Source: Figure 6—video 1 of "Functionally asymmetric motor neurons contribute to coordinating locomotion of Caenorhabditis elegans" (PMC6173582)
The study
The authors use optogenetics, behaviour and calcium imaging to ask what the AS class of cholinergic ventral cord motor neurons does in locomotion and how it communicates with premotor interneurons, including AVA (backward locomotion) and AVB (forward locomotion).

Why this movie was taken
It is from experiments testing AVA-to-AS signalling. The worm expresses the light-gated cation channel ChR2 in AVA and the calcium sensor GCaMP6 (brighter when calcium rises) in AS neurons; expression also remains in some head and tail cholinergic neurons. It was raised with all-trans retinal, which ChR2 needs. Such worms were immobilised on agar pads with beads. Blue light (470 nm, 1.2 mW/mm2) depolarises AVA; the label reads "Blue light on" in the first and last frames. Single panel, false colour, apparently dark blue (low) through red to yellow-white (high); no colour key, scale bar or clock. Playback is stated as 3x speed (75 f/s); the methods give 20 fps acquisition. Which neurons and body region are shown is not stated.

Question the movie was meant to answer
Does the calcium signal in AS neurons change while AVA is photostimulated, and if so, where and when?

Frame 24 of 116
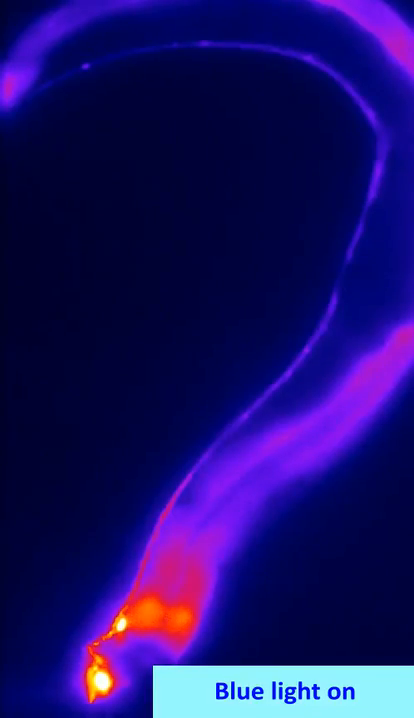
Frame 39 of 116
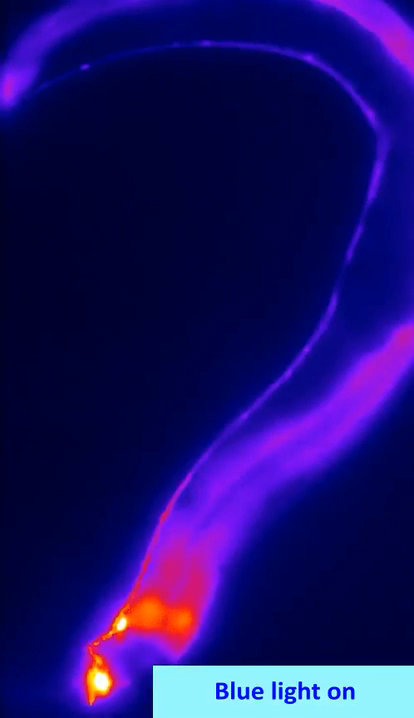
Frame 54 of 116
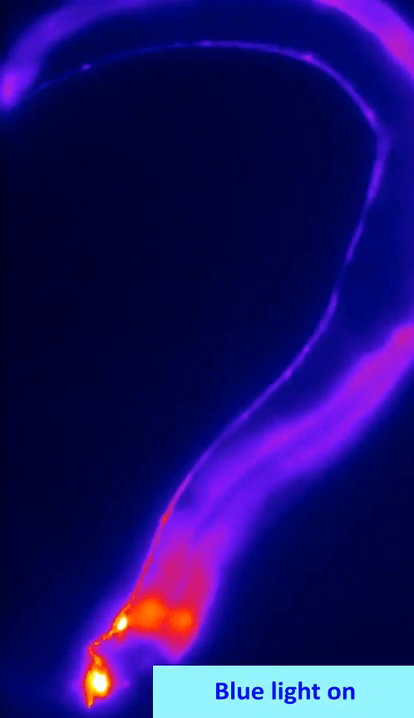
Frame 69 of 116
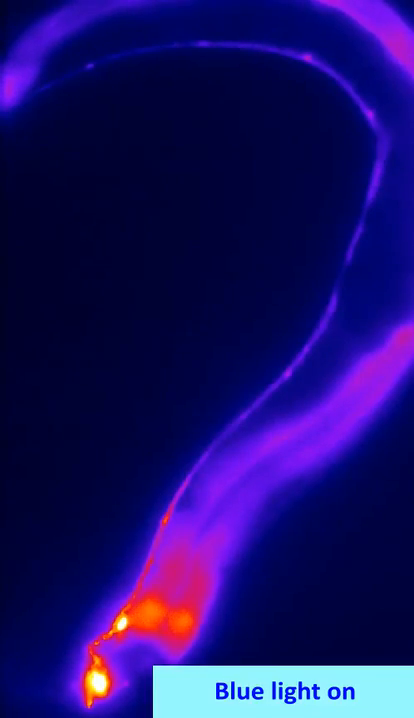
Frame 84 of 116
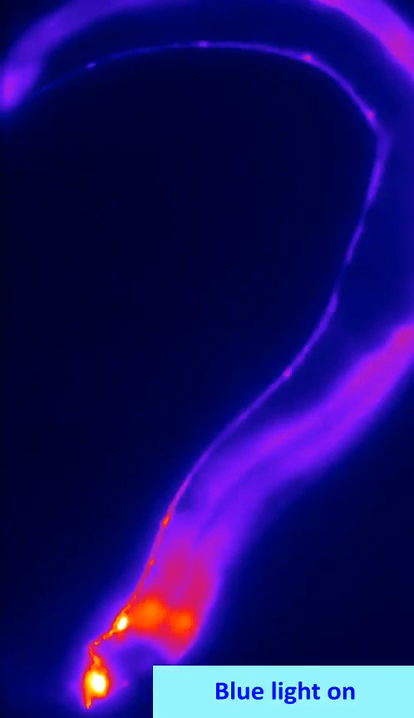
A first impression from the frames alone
Slow, sustained calcium rise at separate cord spots, staggered and not in order along the body. Seen: spots emerge from a nearly uniform cord, brighten over seconds, flatten by about frame 100 and stay up. The midway spot and the one well headward of the bend join later than sites on either side of the midway spot, so no wave sweeps along the cord. Established: AVA axons run the whole cord and ChR2 opens in milliseconds, so shared direct drive could start all cells almost together. Inference: if these are AS somata, individual cells may differ in AVA synapse strength, threshold or recruitment through other neurons. A slow regenerative or plateau-like process in each cell is also possible. Without a pre-light baseline, true latency is unknown.

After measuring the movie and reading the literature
Nerve-cord spots brighten slowly, at staggered times
In one worm, while a command neuron for backing up is driven by light, six of six tracked nerve-cord spots, probably AS motor neurons, slowly brighten; one clearly and a second less clearly start one to two seconds after the earliest, in no head-to-tail order, with the cause untested.

The tests that would establish a cause cannot be run: the movies include no second AVA worm or trial, no worm without retinal, no baseline and no red reference. What follows is one worm.

AS motor neurons receive input from AVA, the command neuron for backing up. Here AVA is driven by blue light while calcium is read from AS cells. The same light excites the sensor, so nothing is seen before stimulation.

The observation holds. Six of six named spots brighten, the strongest from about 78 to 129 units, the weakest from 40 to 53. Light summed over a wide window rises 28-53% in each, against 1-19% for cord between spots, so focus is not the main cause, though the margin is small for one spot.

Starts are unequal. Three spots start near frames 25-29, the midway spot near 47 and the far headward one near 62; the sixth, nearest the tail, has no firm start (13 to 47 by method). Without it the spread is 37 frames, roughly 1.6 s after removing repeats. The headward spot is last on nearly every measure. The midway spot is less secure: at half-rise it trails its neighbours by only 6-7 frames, and it dims before it brightens, so an early decay may hide its start. Order along the body is mixed, so no simple wave passes.

Two parts of the description need correcting. At least three other puncta are visible at the start and lose contrast, partly because the cord around them brightens. The late flattening meets a tail shift and the end of the clip, so a plateau is not shown.

The slow rise is the paper's own result, plotted with its no-retinal control. The stagger is not reported; the paper calls AS neurons 'simultaneously activated' from an AS3/AS8 correlation. That measure is blunt for slow ramps: staggered spots here peak at 0-3 frames' lag, and artificial ramps 20 frames apart still peak at zero. The paper's two cells may nevertheless be synchronous; I did not have their traces.

In the AVB movie six spots start within 6 frames, so the method can detect a shared start, but the whole cord brightens then and could align them. One worm each does not show that AVA and AVB differ.

I conclude that the rise is real and some timing difference is likely real in this worm. Synapse strength, excitability, ongoing network activity and masking decay remain untested. A neurons are already known to be uneven in immobilised worms, and AS11 differs from other AS cells.

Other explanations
(a) Spontaneous or network activity unrelated cell by cell to AVA. For: three puncta lose contrast while six rise; in the AVB movie the rise waits about 3 s and then starts together, like a state change. Against: Fig. 6A mean needs retinal. Contributes: 0.4.
(b) Early bleaching or indicator decay masking slow rises. For: 638 px falls 55.9 to about 51 first and its flux 3790 to 3533; AVB spots mostly dip first; Fig. 6B traces dip. Against: 163 px flux is nearly flat to frame 48 (2515, 2556, 2443) then climbs to 3435. Part: 0.35; all: 0.1.
(c) Motion or focus. For: tail moves; 163 px narrows 6.5 to 5.5 px; the cord at 100 px also brightens up to about 15% late. Against: flux rises, widths at 270, 355 and 638 px steady, tissue flat. All: 0.05.
(d) Palette, compression, duplicate frames. For: stepwise traces. The effect is a few frames, not 20-40. All: 0.05; it can explain the 6-7 frame half-rise difference of 638 px.
(e) Plateau-like process in each cell: untested, 0.15.
(f) Some spots are not AS somata. 638 and 610 px are only 28 px apart and behave oppositely, so at least one may not be an AS soma. At least one of six risers non-AS: 0.3.

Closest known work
NEAREST: PMC6173582 (source, opened): same experiment; reports the slow rise and calls AS3 and AS8 synchronous by correlation. Left as new: unequal onsets among six spots in one worm, which partly conflicts with its wording.
PMC5780044 (opened, searched passages): AVA stimulation potentiates A-neuron rhythmic output; in glued worms only some A neurons show sporadic calcium activity, and after ablation they vary widely in amplitude with a shared ~50 s cycle. Same: uneven motor neurons in an immobilised worm. Differs: A class; no onset order under AVA light in passages read.
PMC5364397 (opened, searched passages): light on command interneurons gives bursts of postsynaptic current with a large initial transient in VA5. Differs: one A neuron, electrophysiology.
PMC5498135 (opened, searched passages): AS11 is molecularly and connectionally distinct from AS1-10; no activity.
PMC10632145 (abstract only): stimulation-evoked calcium atlas with temporal properties, head neurons.

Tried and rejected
Travelling wave: order not monotonic. One punctum sliding from 610 to 638 px: both present together and staying in place. Pure refocusing: flux rises. Stagger made by the method: same code gives a 6-frame spread in the AVB movie, but that is a partial control because of the shared diffuse brightening. Full 49-frame spread: dropped, since it rests on 874 px. AVA and AVB recruit differently: rejected, one worm each and half-rise spreads 28 against 21 frames. Zero-lag correlation as proof of simultaneity: pairs here peak at 0-3 frames, r 0.84-0.99; synthetic ramps offset by 10 or 20 frames peak at 0, but 30 and 40 give 6 and 10, so the measure is blunt rather than blind. The first bootstrap run failed on a print error and was repeated.

